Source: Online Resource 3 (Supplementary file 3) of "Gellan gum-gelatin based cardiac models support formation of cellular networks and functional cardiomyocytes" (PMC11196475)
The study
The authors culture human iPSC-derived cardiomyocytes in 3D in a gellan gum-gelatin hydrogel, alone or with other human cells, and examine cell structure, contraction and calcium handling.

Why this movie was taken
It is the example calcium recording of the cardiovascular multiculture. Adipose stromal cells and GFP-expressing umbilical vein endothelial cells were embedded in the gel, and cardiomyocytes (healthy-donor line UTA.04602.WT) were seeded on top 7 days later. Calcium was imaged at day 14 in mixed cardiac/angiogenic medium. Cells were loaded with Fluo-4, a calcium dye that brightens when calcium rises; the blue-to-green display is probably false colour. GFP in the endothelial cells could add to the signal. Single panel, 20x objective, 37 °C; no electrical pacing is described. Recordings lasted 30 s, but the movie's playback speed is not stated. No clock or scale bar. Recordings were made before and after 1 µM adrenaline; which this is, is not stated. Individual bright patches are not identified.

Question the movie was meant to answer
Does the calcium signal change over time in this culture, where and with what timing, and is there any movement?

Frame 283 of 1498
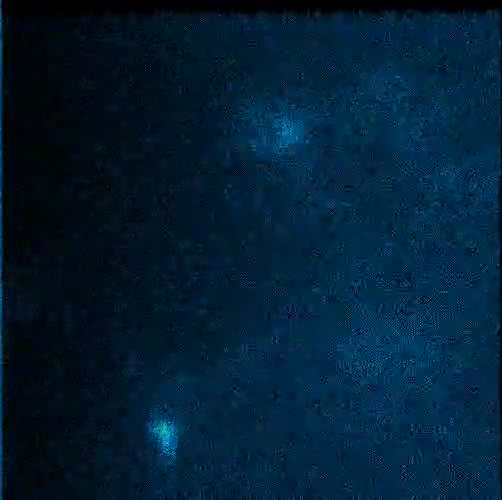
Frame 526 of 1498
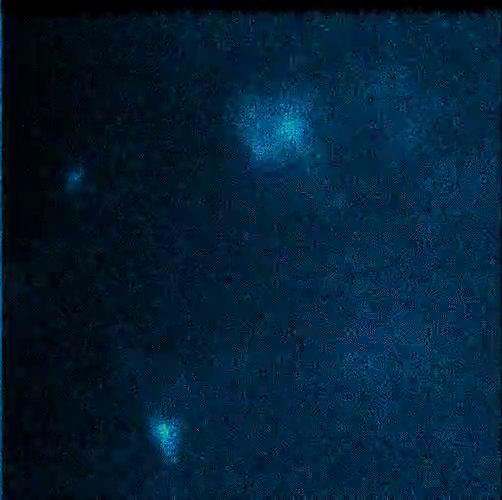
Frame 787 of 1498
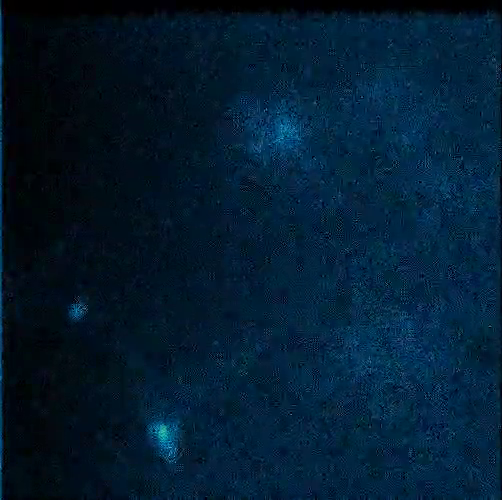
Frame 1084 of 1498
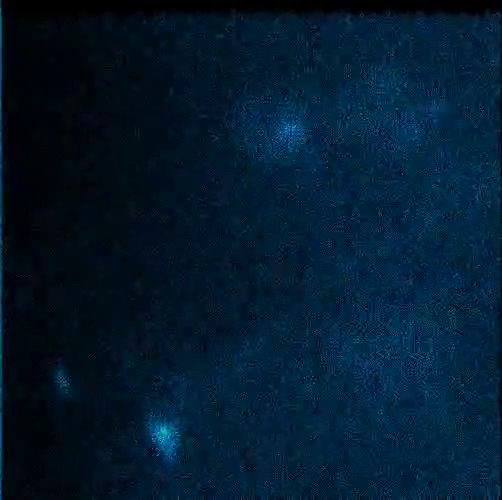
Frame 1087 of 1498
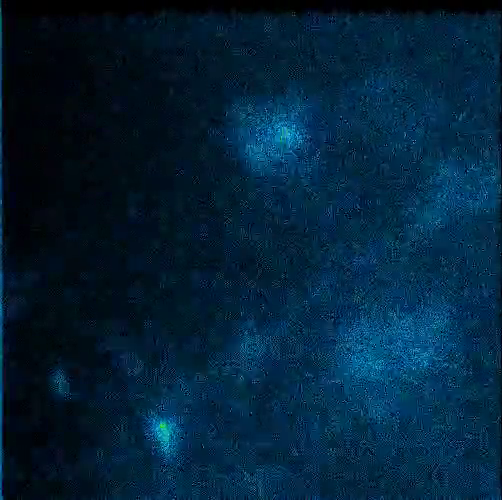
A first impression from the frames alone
Two cardiomyocyte groups in one small field slip through each other's phase about three times while each stays regular. Seen: the first site beats about every 23.4 frames and the broad area about every 22.2. They are opposed at 526 and 1282 (first site high, broad area dark) and coincide at 1070 and 1087. The first site's lag passes through all phases. Known: gap junction-coupled cardiomyocytes keep a fixed conduction delay, so a lag covering every phase argues against one pacemaker driving both. Inference: cardiomyocytes seeded on this gel form electrically separate islands with their own pacemakers, perhaps isolated by non-myocytes, gel or depth. A tissue described only by its mean calcium trace would look irregular although each island is regular.

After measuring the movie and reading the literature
Neighbouring heart-cell groups keep separate beats
In one 30-second movie of lab-grown heart tissue, three groups of cells beat at three different rates and drift past one another, and one group is also seen shifting position in time with another group's beat without taking on its rhythm.

What cannot be settled comes first: nothing here paces a site, maps voltage or stains this field, and it is the only multiculture calcium movie. The cause of separation is untested.

The observation holds. The upper group (A) beats every 23.4 frames and the broad network (B) every 22.2; A slides 3.4 times through B's cycle. The same method finds 6 of 6 other B-rhythm regions locked to B (R 0.93-0.98). A third, faint band (C) beats every 25.9 frames and slips against both, so 2 of 2 independent sites drift against B. 'Stays regular' needs softening: over the recording A slows by about 7% and B by about 4%.

The best reading is several groups with their own pacemakers and no detectable electrical coupling. A drops no beats, which argues against one pacemaker with block. A's intervals do not depend on B's phase (0.05 frames, p 0.96), and a smooth 3% effect would have been found. Against this, A's slide slows near coincidence on 2 of 4 passages, and effects below 3% or brief captures could be missed. Weak coupling therefore keeps about 15%. Cell identity and missing junctions are inferred; troponin clumps and strands with gaps in another sample in the same medium fit.

One further thing is seen. Sorted by B's phase, with A at rest, A's core shifts by about 8 px, against at most 3.3 px for 40 arbitrary phases. Its top and bottom edges change in antiphase, as a moving object does. That B pulls A is inferred from timing; the shift is down and left, not towards B's brightest patch, so the pulling part is unknown. A's centroid also varies at its own rhythm and at C's. Whether A is stretched or merely carried along is unmeasured.

Elsewhere, separate rates appear in 1 of 2 other calcium movies: the 3D monoculture has clumps with 23 and 21 beats, while the 2D control has one rhythm. The finding is thus not special to the multiculture. The brightfield movie has one motion period in 312 of 312 blocks, but motion does not prove shared excitation.

The paper analyses single-cell regions and plots one trace per condition; it does not report several rhythms in one field in what was read. The nearest known result is the same group's note of separately beating areas in monoculture beside a synchronous construct; local subgroups are also known. What remains new is modest: measured slip in this multiculture, and one group moved at another's rhythm without locking, unlike spheroids that synchronise mechanically.

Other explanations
1) Weak coupling below the locking threshold: expects slowing near a preferred phase. For: slow slip near coincidence on 2 of 4 passages. Against: quick on the other 2, interval modulation 0.05 frames, p 0.96. About 15%; coupling weaker than about 3% is not excluded.
2) One pacemaker with conduction block or a growing delay that resets: expects dropped beats. A's 60 intervals are all 21.0-26.7 frames, none doubled. About 3%.
3) Motion or focus change mistaken for calcium: cannot make A's rhythm, since A's movement follows B while its brightness follows its own 23.4-frame cycle. About 2% for A, 10% for faint C.
4) Stray light from B explains the B-rhythm signal in A: expects in-phase light stronger on the side facing B. Seen: top and bottom in antiphase and a shift down and left, away from B's main patch. About 5%. The net B-rhythm amplitude in A (0.85 against 12.6 for its own) is a signed mean in which antiphase edges cancel, so it is not by itself proof of no B calcium in A.
5) Compression or repeated frames: no duplicate sampled frames; a codec would not give three place-specific rhythms. About 1%.

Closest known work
Passages, not whole papers, were read in each opened case.
NEAREST: PMC5595750 (opened), same group: cardiomyocyte monoculture had 'smaller separately beating areas' while the vascular construct was large and synchronous. Same: separately beating areas of human stem-cell cardiomyocytes. Differs: there in monoculture, here in the multiculture; no rates or phase slip in the passages read.
PMC13405318 (opened): cardiomyocyte clusters form several local synchronous subgroups. Same kind; brightfield motion, no calcium.
PMC3123623 (opened): two unconnected mouse cardiomyocytes beat independently; a fibroblast bridge synchronises them, imperfectly.
PMC8313529 (opened): pairs of human iPSC cardiac spheroids synchronise through a shared probe without touching. Differs: here movement is shared but no locking is seen.
PMC4632504 (opened): non-myocyte fraction changes beating frequency; no separate islands in the passages read.
PMC5754453 (abstract only): motion and calcium from the same Fluo-4 video.
LEFT AS NEW: measured phase slip of three groups in this multiculture, and one group moved at another's rhythm without detectable change of its own intervals.

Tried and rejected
First centroid test of A's motion mixed brightness with position; repeated with A held in diastole or at peak. Undetrended interval test (0.18 frames, p 0.73) replaced by a detrended one with power. Coupling tests on C (C by A 0.43 frames, p 0.78; C by B 0.86, p 0.34) had too little power and carry no weight. Extra spectral lines in C (24.4, 27.9) are attributed to its drifting rate. Missed onsets in the lower-left spot and mid-streak (longest intervals about 45 frames) are read as detection errors in dim regions, because the brighter patch, streak, left and bottom regions have none. Delay within B is below the 3-frame sampling. Two literature searches gave nothing closer.

